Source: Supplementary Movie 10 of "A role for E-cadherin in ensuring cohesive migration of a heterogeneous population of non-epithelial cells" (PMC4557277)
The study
The authors film the posterior midgut migrating in living Drosophila embryos and test how the adhesion protein E-cadherin, its membrane trafficking and the polarity protein Bazooka (Baz/Par3) bear on this movement. The tissue mixes epithelial cells (PMECs) with mesenchymal cells, including interstitial cell precursors (ICPs).

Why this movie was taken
It is an example of the movies used to track nuclei when Baz-GFP is expressed in all midgut cells. StingerGFP labels midgut nuclei; Baz is also GFP-tagged, so the two may not be separable in this single greyscale channel. For tracking, PMECs were identified by nuclear diameter below 3.5 µm and ICPs above 5.5 µm. Two-photon imaging, embryo mounted dorsally or laterally (which one is not stated); projection of 2 slices of 1.5 µm. It begins at the start of germband retraction, one frame every 2 min; the file has 11 frames, though the methods describe 60 min recordings. No clock or scale bar is visible in the frames supplied.

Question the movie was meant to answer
How do the two kinds of midgut cell move (speed, coordination with neighbours, straightness of path) when Baz-GFP is expressed throughout the midgut?

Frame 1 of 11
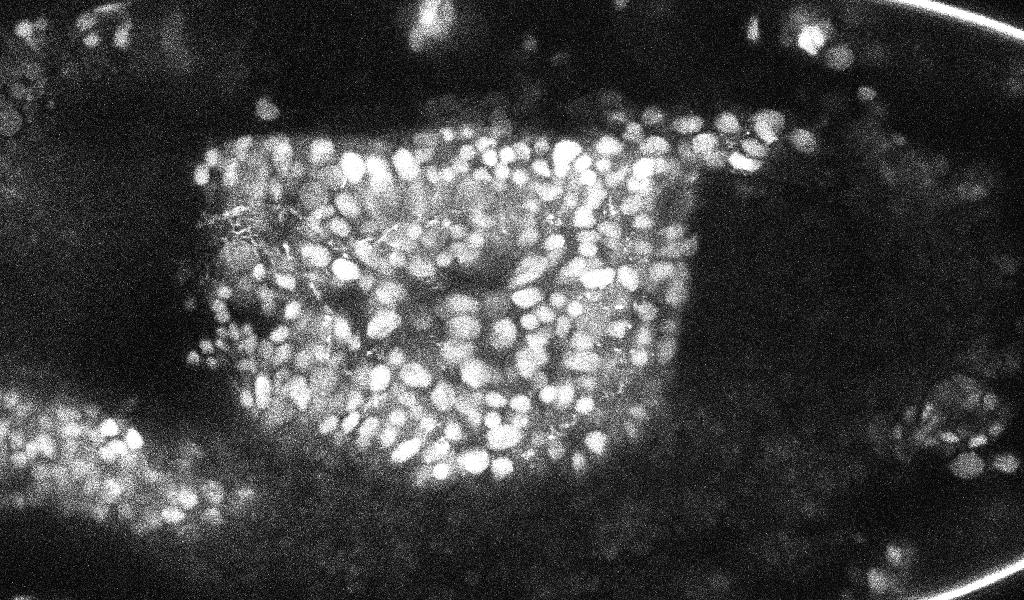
The posterior midgut is a compact mass of many closely packed cells at the start of germband retraction, about to migrate. In normal development this endoderm internalises as an epithelium, then undergoes an epithelial-to-mesenchymal transition: it loses apical polarity and epithelial junctions, while E-cadherin and Baz stay highly expressed but delocalised (PMC8167899). Principal midgut epithelial cells (PMECs) then migrate in contact with the visceral mesoderm, which is unlabelled here, and later rebuild the gut epithelium; interstitial cell precursors (ICPs) travel inside the cluster with them.

Bazooka normally helps position apical junctions, so supplying Baz-GFP to all midgut cells asks whether extra polarity protein alters contacts, and so how fast, straight and coordinated each cell type moves.

Nuclei of clearly different sizes already intermingle, small round ones beside large oval ones, consistent with PMECs and ICPs sharing the mass. Adult midgut precursors also have small nuclei, and intermediate sizes cannot be assigned by eye. Fine threads and puncta between nuclei are probably Baz-GFP at cell contacts: StingerGFP shares the channel, but comparable threads are not evident in the paper's wild-type movie with the nuclear marker alone. A string of nuclei extends from one corner toward the nearby embryo pole, perhaps a leading arm of the tissue. A second labelled group lies apart behind, perhaps anterior midgut. Direction and speed cannot be judged yet.

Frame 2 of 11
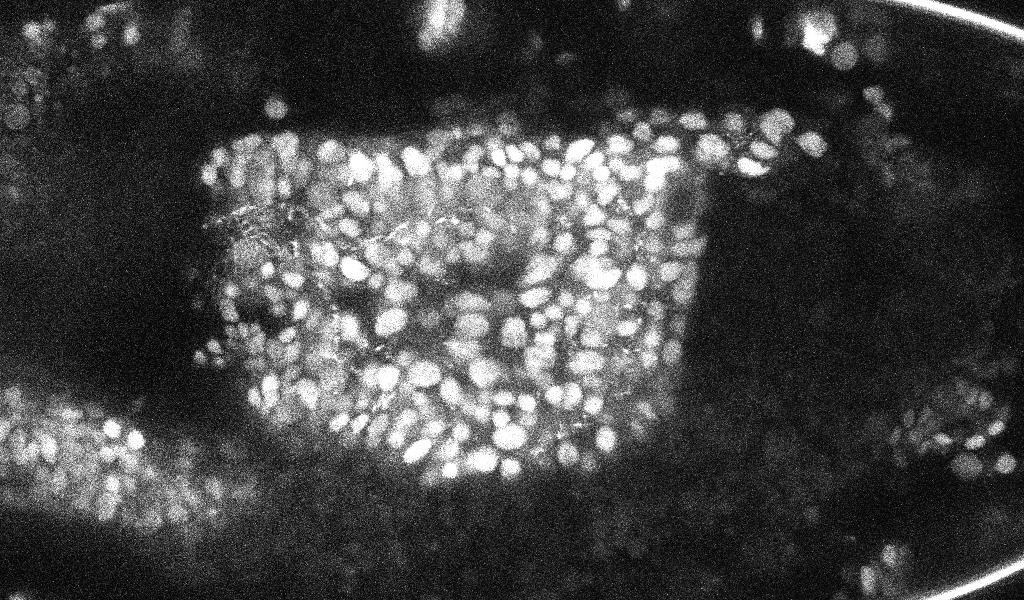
The posterior midgut moves as one coherent body over these two minutes. Nearly every nucleus, small or large, shifts toward the nearby pole by about 0.6 of a small nucleus's width, and most neighbours keep their places. The string of nuclei ahead and an isolated cell beside the mass make a similar step, while the embryo's edge and the separate group behind barely move, so the whole embryo is not simply drifting.

Labelled cells near the pole move too, by roughly half the midgut's step and in opposite directions on the two flanks: poleward on the side of the string, away from the pole on the other. That is what tissue turning around the posterior end during germband retraction would do, if this pole is posterior.

A shared displacement with so little neighbour exchange could therefore be carriage by the retracting germband, coordinated crawling on visceral mesoderm, or both; this step cannot separate them. Cohesion through retained E-cadherin contacts would fit either.

The fine threads persist and travel with the adjacent nuclei, which supports stable structures such as Baz-GFP-rich contacts. No difference between PMECs and ICPs is apparent yet.

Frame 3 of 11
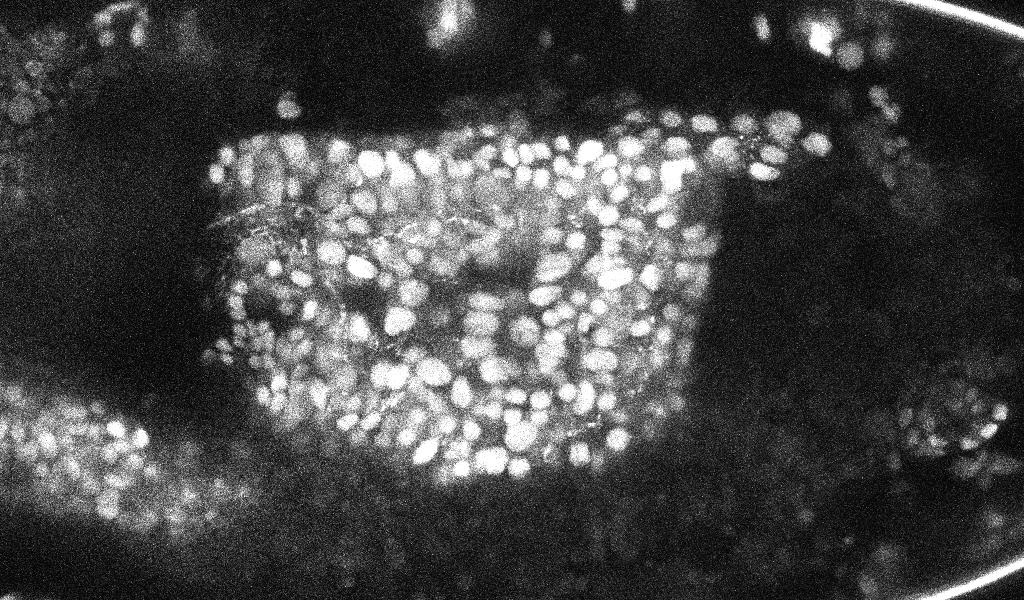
The posterior midgut keeps advancing toward the nearby pole, and it now deforms slightly as it goes. Nuclei on the pole-facing side move roughly one and a half times as far as those at the trailing edge, so the mass stretches a little along its path. The gradient is smooth, and small and large nuclei lying side by side move together with almost no neighbour exchange. That fits a cohesive tissue better than PMECs or ICPs each crawling independently. It does not say where the force comes from: pull from the retracting germband and traction led by cells at the front would both make the front move faster.

The string ahead no longer keeps pace: its tip advances only about half as far as its base, so these cells bunch as the main body gains on them. They may meet more resistance or have a different attachment.

The threads between nuclei persist and are carried with the tissue, again consistent with stable Baz-GFP at contacts. The group behind shifts only slightly, so embryo drift explains little of the motion.

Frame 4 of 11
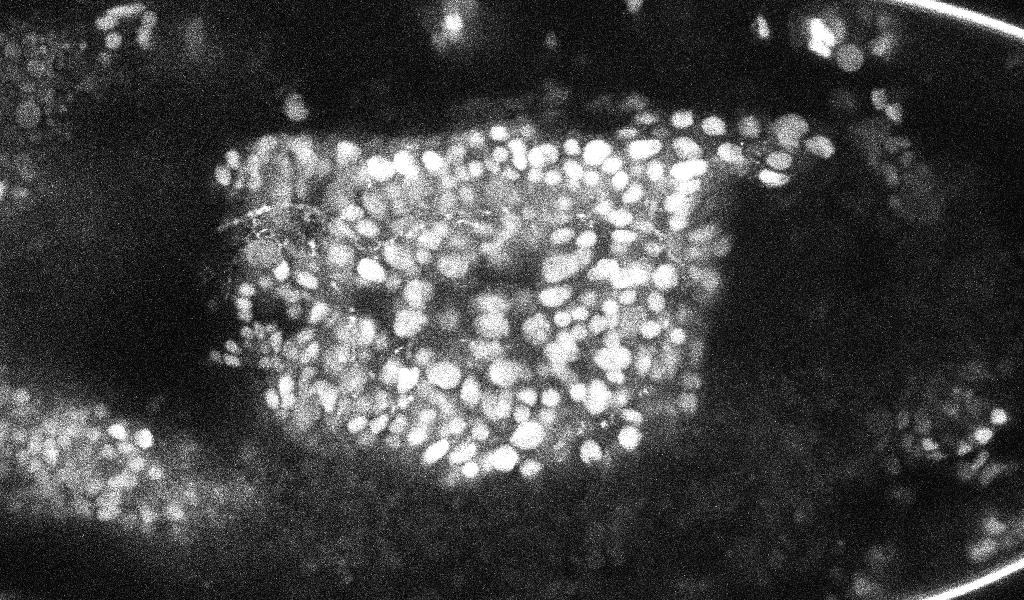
The posterior midgut continues its cohesive advance toward the nearby pole, with no sign yet that PMECs and ICPs move differently. The stretching seen earlier continues at the same rate: nuclei at the trailing edge move a little less than those in the middle, and many near the pole-facing side move furthest. Large nuclei keep almost the same small neighbours, so the tissue moves as a collective and not as cells migrating singly; germband carriage and coordinated traction could each drive that.

The lag in the string spreads backward. Its base as well as its tip now advances only about a third to a half as far as the pole-facing cells beside it, so the bulk gains on the whole string. Its cells probably meet resistance or are anchored differently.

A few nuclei brighten at the pole-facing corner near the string, most likely rising into this thin optical section, so some motion is out of plane.

The threads are not uniformly stable: the trailing arc persists and travels with the tissue, but one short thread near the far margin fades while another becomes clearer near the pole-facing side. Focus or contact remodelling could explain either.

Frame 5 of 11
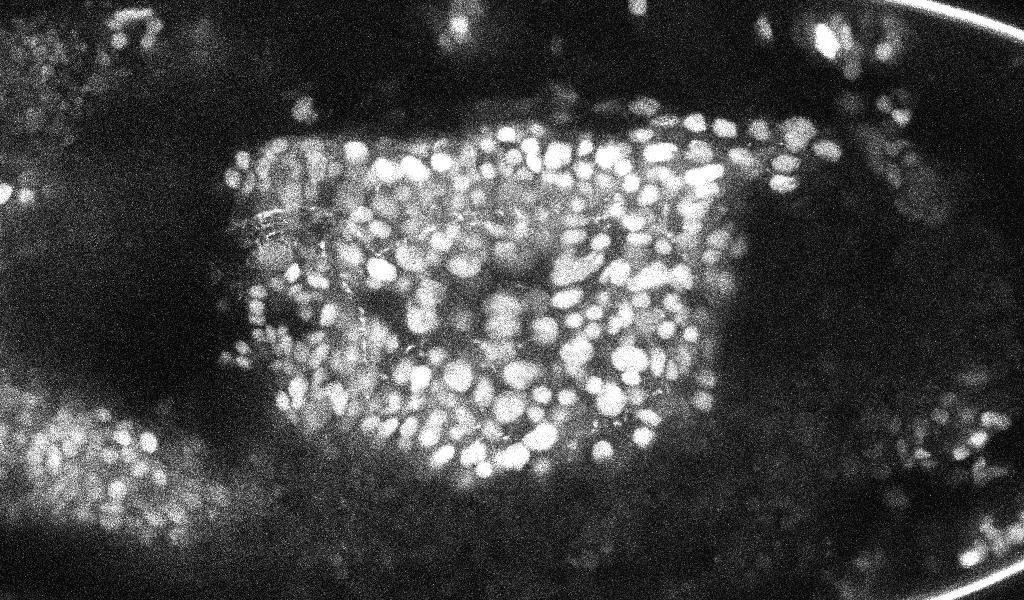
The posterior midgut again advances toward the nearby pole as one cohesive tissue, slightly faster than before, but its strain is uneven. Trailing-edge cells move least, and many cells toward the pole-facing side move up to about one and a half times as far, so stretching continues. A patch near the central nucleus-poor gap lags behind cells farther along the mass, which may reflect local differences in attachment or depth.

This patchiness does not sort by nuclear size: large, ICP-like nuclei and small, PMEC-like neighbours alongside them make similar steps, with little neighbour exchange. Collective movement therefore still dominates, whether carried by the germband or driven by coordinated traction.

The string keeps compressing: its tip moves about two-thirds as far as the cells at its base and half as far as the pole-facing bulk. Labelled cells on the string's flank shift poleward while those beside the pole on the opposite flank move the other way, so surrounding tissue is on the move too. Far behind the mass, a few new nuclei become clear on the other side of the dark, probably yolk-filled, space; they may belong to the anterior midgut.

The trailing arc of threads travels with its neighbours and a short thread becomes clearer beside it, but the wavy thread in mid-mass has largely faded; changing focus or remodelling of Baz-GFP contacts could explain both.

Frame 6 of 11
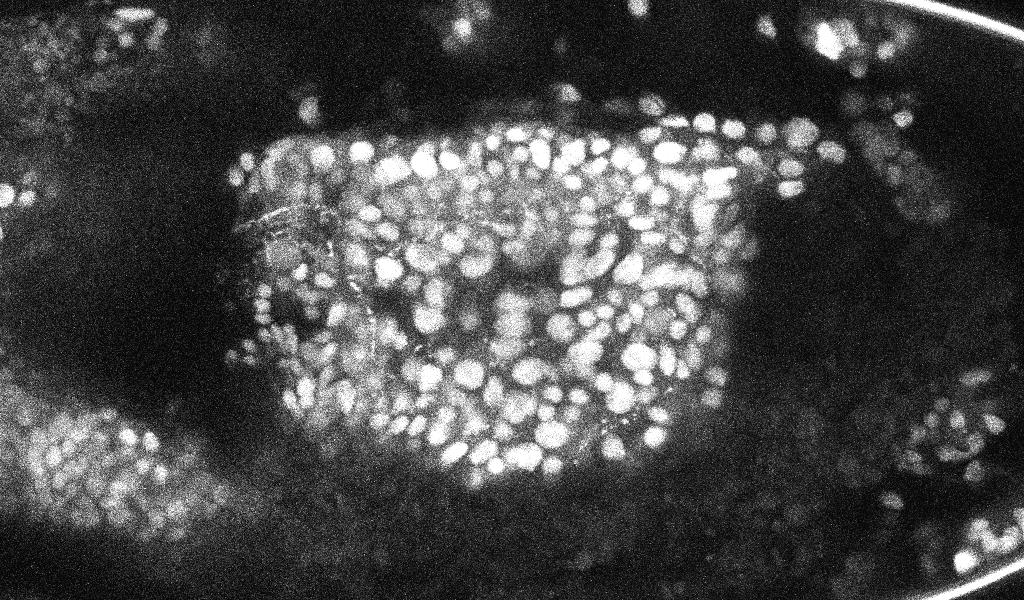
The posterior midgut takes another cohesive step toward the nearby pole, as large as the last once a small backward shift of the whole embryo is allowed for. Cells from the middle to the pole-facing side advance by similar amounts, while the trailing edge moves about three-quarters as far as the middle, so stretching is steeper toward the rear. The patch near the central gap no longer clearly lags, so its earlier delay was probably transient or partly measurement scatter and not a lasting difference in attachment.

Large, ICP-like nuclei and small, PMEC-like neighbours still move together with little exchange. Shared movement explains this better than separate crawling, but it leaves open how much is germband carriage and how much coordinated traction. The string ahead keeps compressing, since its tip again moves only about half as far as its base.

The trailing arc of threads loses some of its parallel strands, while the beaded line beside it sharpens. Puncta near the far margin travel with their cells. Baz-GFP contacts may be remodelling, but several nuclei also sharpen or brighten, so changing depth is an equally good explanation.

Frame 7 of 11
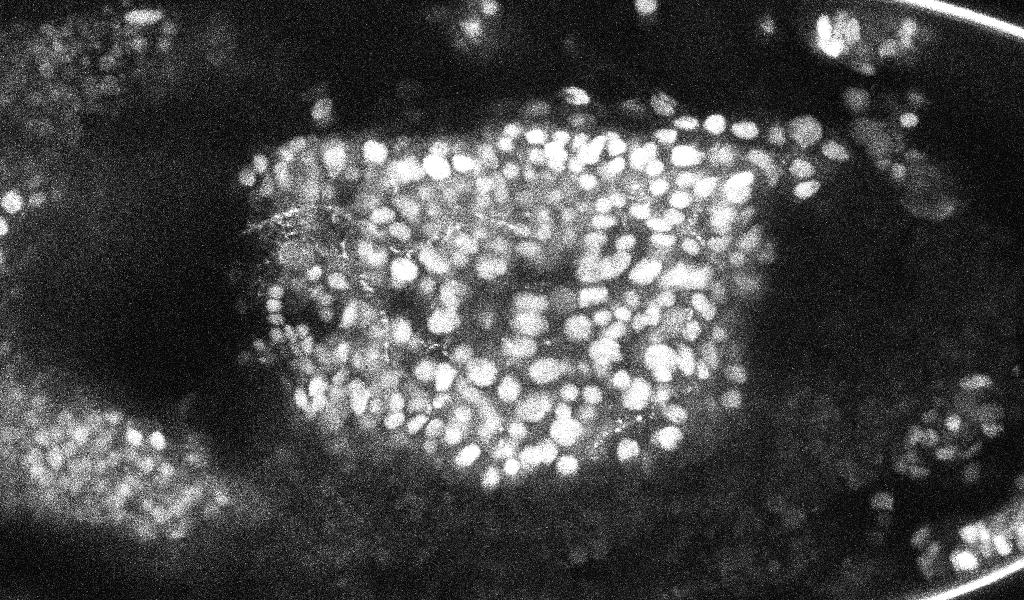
The posterior midgut keeps moving toward the nearby pole as one body. This step looks longer than those before it, but part of it is the whole embryo shifting forward; with that removed the tissue moves only slightly faster. Trailing cells still move about three-quarters as far as mid-mass cells, and nuclei in the pole-facing half travel furthest, so stretching continues almost unchanged. Large and small nuclei side by side take similar steps with their order kept; a few gaps close slightly, as between a large nucleus and its oval neighbour near the pole-facing margin. That is local packing or a depth change and not neighbour exchange, and still favours collective movement over independent crawling.

The string deforms unevenly: its tip advances less than half as far as its base, while a cell on its inner side moves about as far as the main mass and draws closer to the tip.

The beaded line that sharpened earlier has largely faded, while the trailing arc and far-margin puncta persist. Its brief clarity therefore probably reflected depth, although Baz-GFP contact turnover remains possible.

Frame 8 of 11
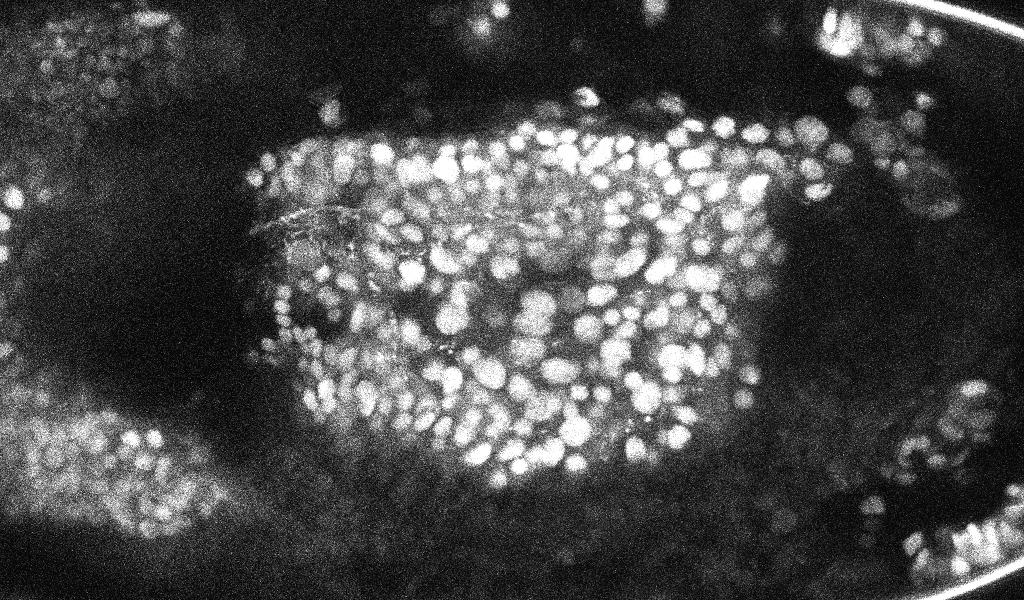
The posterior midgut again advances toward the nearby pole, and the cells around it show that surrounding tissue is moving too. On one flank, scattered cells move about as far as the trailing midgut cells. Beside the pole on the opposite flank, labelled cells keep shifting the other way. Opposed flows rule out simple embryo drift and fit tissue turning around the pole with germband retraction, which could carry the midgut; active midgut traction could still contribute.

Stretching eases: trailing and mid-mass cells now take nearly the same step, and most of the pole-facing half moves only a little further. The exception is the corner next to the string, where cells move nearly one and a half times as far as the trailing ones. Large and small nuclei are mixed among both faster and slower cells, with neighbour order largely kept, so no PMEC–ICP difference emerges. The string's tip still lags, while its inner cell keeps pace with the main mass.

Nuclei ringing a gap in the pole-facing half dim as others fill out, probably through changing depth. The trailing Baz-GFP-like arc persists and travels with the tissue.

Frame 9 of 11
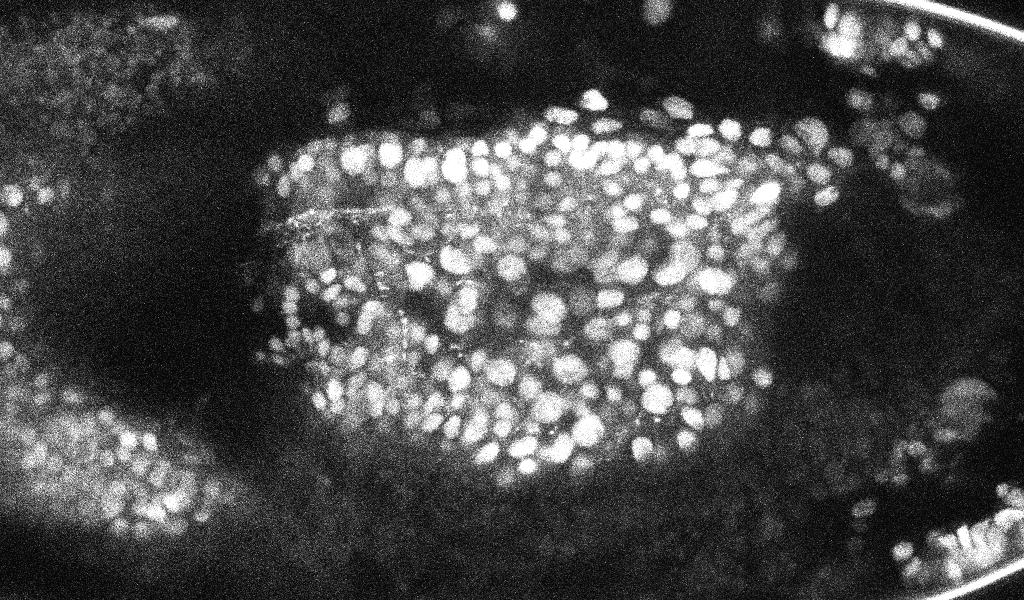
The posterior midgut keeps advancing toward the nearby pole with its interior intact, but it now shears along the flank that feeds the string. Cells in the row leading into the string move only about half as far as those just inside them, and the string's tip hardly moves, so the interior slides past this edge. The tip now lies against a dim, ring-like labelled cluster, so these cells may be jammed against tissue ahead; different anchorage is the alternative.

Trailing cells keep pace with the mid-mass, while many pole-facing cells step about a quarter further, so the remaining stretch sits in the front half. Large, ICP-like nuclei and small neighbours within the bulk still move alike. Beside the pole on the opposite flank, cells again move the other way, as expected if the tissue is turning around that end with germband retraction.

Nuclei sharpen outside the string-side flank and beside the pole-facing gap, probably through depth change. The Baz-GFP-like arc persists, while a fine line beyond it fades and beaded puncta appear deeper in the mass, so contact remodelling and focus remain inseparable.

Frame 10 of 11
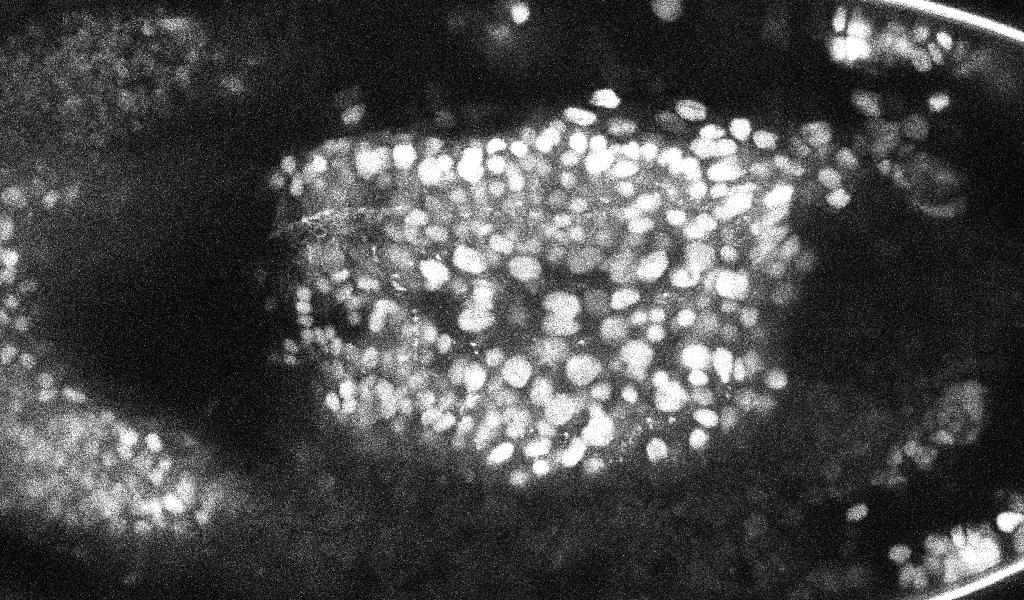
The posterior midgut advances toward the nearby pole almost as a rigid block: trailing cells now step about as far as most mid-mass cells, except at the extreme rear margin, so the rear stretching of the opening ten minutes has largely relaxed. Large, ICP-like nuclei and small neighbours again move alike, which favours collective movement over cell-type-specific crawling.

The shear along the string side retreats toward the tip. The tip and the large nucleus behind it move only about a quarter to a third of the bulk step, but cells at the base of the string now nearly keep pace, as does its inner cell. Labelled cells farther out on that flank also move poleward, and those on the opposite flank go the other way, which fits tissue turning around the pole during germband retraction.

Within the pole-facing half, one curved, large profile resolves into two and a paired profile becomes more clearly two-lobed. These are probably overlapping nuclei shifting in depth; nothing shows a division. The Baz-GFP-like arc travels with its neighbours but looks fainter, so focus or remodelling remains unresolved.

Across the dark space behind the mass, small nuclei now form a curved row joined to the separate group, perhaps the edge of the anterior midgut coming into the plane.

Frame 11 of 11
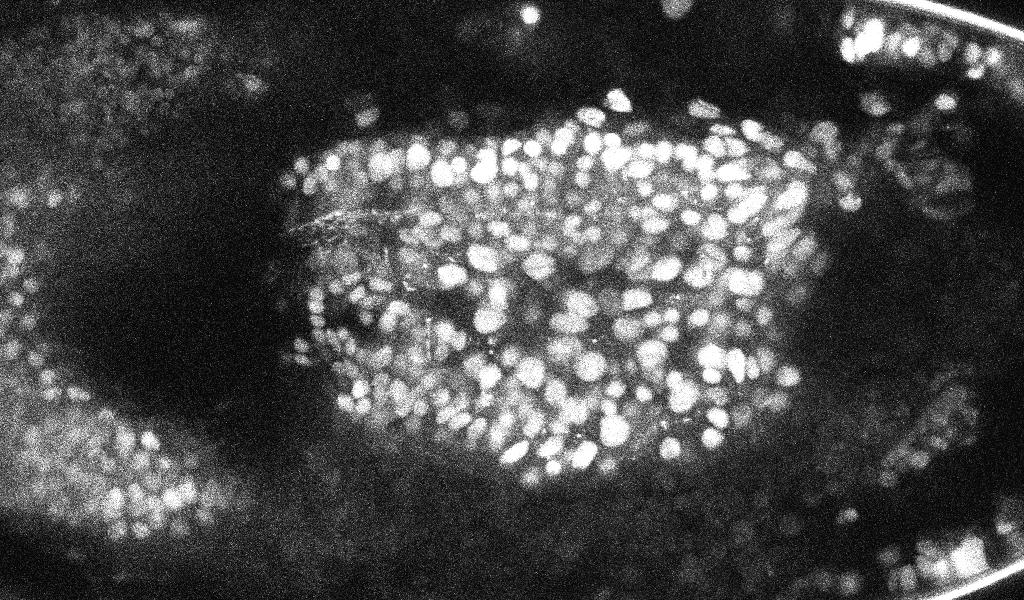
The posterior midgut finishes the movie still advancing poleward as a near-rigid block and at its fastest, about half as fast again as in the first interval. Trailing cells, mid-mass cells and most pole-facing cells take similar steps, so rear stretching stays relaxed. Cells at the base of the string still move somewhat less, though its inner cell keeps pace. Labelled cells on the opposite flank again go the other way, supporting tissue turning around the pole during germband retraction.

Local slip now appears around the central gap. The two-lobed profile begins to separate into two large nuclei as its upper partner moves clearly further than the lower, and a large neighbour below takes a shorter step than usual. These ICP-like cells are probably sliding or changing depth; other large nuclei match nearby small ones, so this is no consistent PMEC–ICP difference.

The Baz-GFP-like arc sharpens again, so its earlier fading was probably focus and not contact loss. Over these 20 minutes cohesive movement dominates. Its steps are about as long as in the paper's wild-type example, but one embryo of each, without scale bars, cannot show what Baz-GFP changes.

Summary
The posterior midgut is a cohesive mass of small, PMEC-like and large, ICP-like cells; adult midgut precursors may be among the small ones. Normally it sheds its epithelial polarity, keeps E-cadherin and migrates on visceral mesoderm while the germband retracts. Here (0–20 min) it moves toward the nearby pole, probably posterior, covering roughly six to nine small-nucleus widths. It gains speed by about half over the movie; the apparent stops and starts between frames are mostly small shifts of the whole embryo. From about 2 to 12 min the pole-facing half outpaces the trailing edge and the tissue lengthens slightly; stretching then eases and the bulk moves almost as a block by 18–20 min. Throughout, neighbours mostly keep their places, while the string of cells ahead lags and bunches. From the first interval, labelled cells beside the pole on the opposite flank move the other way, as tissue turning around the pole would. Germband retraction is therefore visible and may carry the midgut, but collective traction would look much the same and is not separable. Threads resembling Baz-GFP contacts ride with the tissue, clearest in a trailing arc.

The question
The movie answers this partly. Nuclei followed through all 11 frames travel on nearly straight paths (net distance about 99% of path length), strongly coordinated with neighbours. Once position in the tissue is allowed for, large and small nuclei do not differ in speed or straightness. Differences follow position instead: the trailing edge lags in frames 3 to 7 and the string side most clearly in frame 9. By frame 11 a few large nuclei by the central gap slip past one another, too few to generalise. Wild-type PMECs and ICPs are also directional and coordinated, at 1.2 µm per min (PMC8167899), and steps here resemble those in the paper's wild-type example. Exact speeds need a scale, germband carriage must be subtracted, and Baz-GFP's effect needs several embryos of each kind.

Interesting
First, the string compresses and the bulk shears past it (frames 3 to 11). Its cells could be jammed against the labelled cluster that its tip meets, or be differently anchored. I am confident of the lag, unsure of the cause. Cutting the string or its surroundings by laser, with visceral mesoderm labelled, would show whether it resists or tethers the bulk.

Second, a long arc of threads near the trailing edge persists for 20 min, while a wavy mid-mass thread fades by frame 5 and beaded lines come and go. They could be Baz-rich contacts spanning several cells that mechanically couple them. Comparable threads are not evident in the wild-type nuclear-marker movie, which favours Baz-GFP. Confidence in the arc's persistence is high, in identity moderate. Separate colours for Baz, E-cadherin and nuclei, with deeper stacks and photobleaching, would test identity and turnover.

Third, labelled cells appear outside the mass. Some collect beside the pole on the opposite flank's outer margin from frame 3 and move away from the pole; others form a curved row across the dark space behind from frame 5. The first could be germband tissue turned inward by retraction, the second anterior midgut approaching. Confidence is moderate, because depth changes could add cells. Lineage markers, volumetric tracking and blocking retraction would distinguish these.

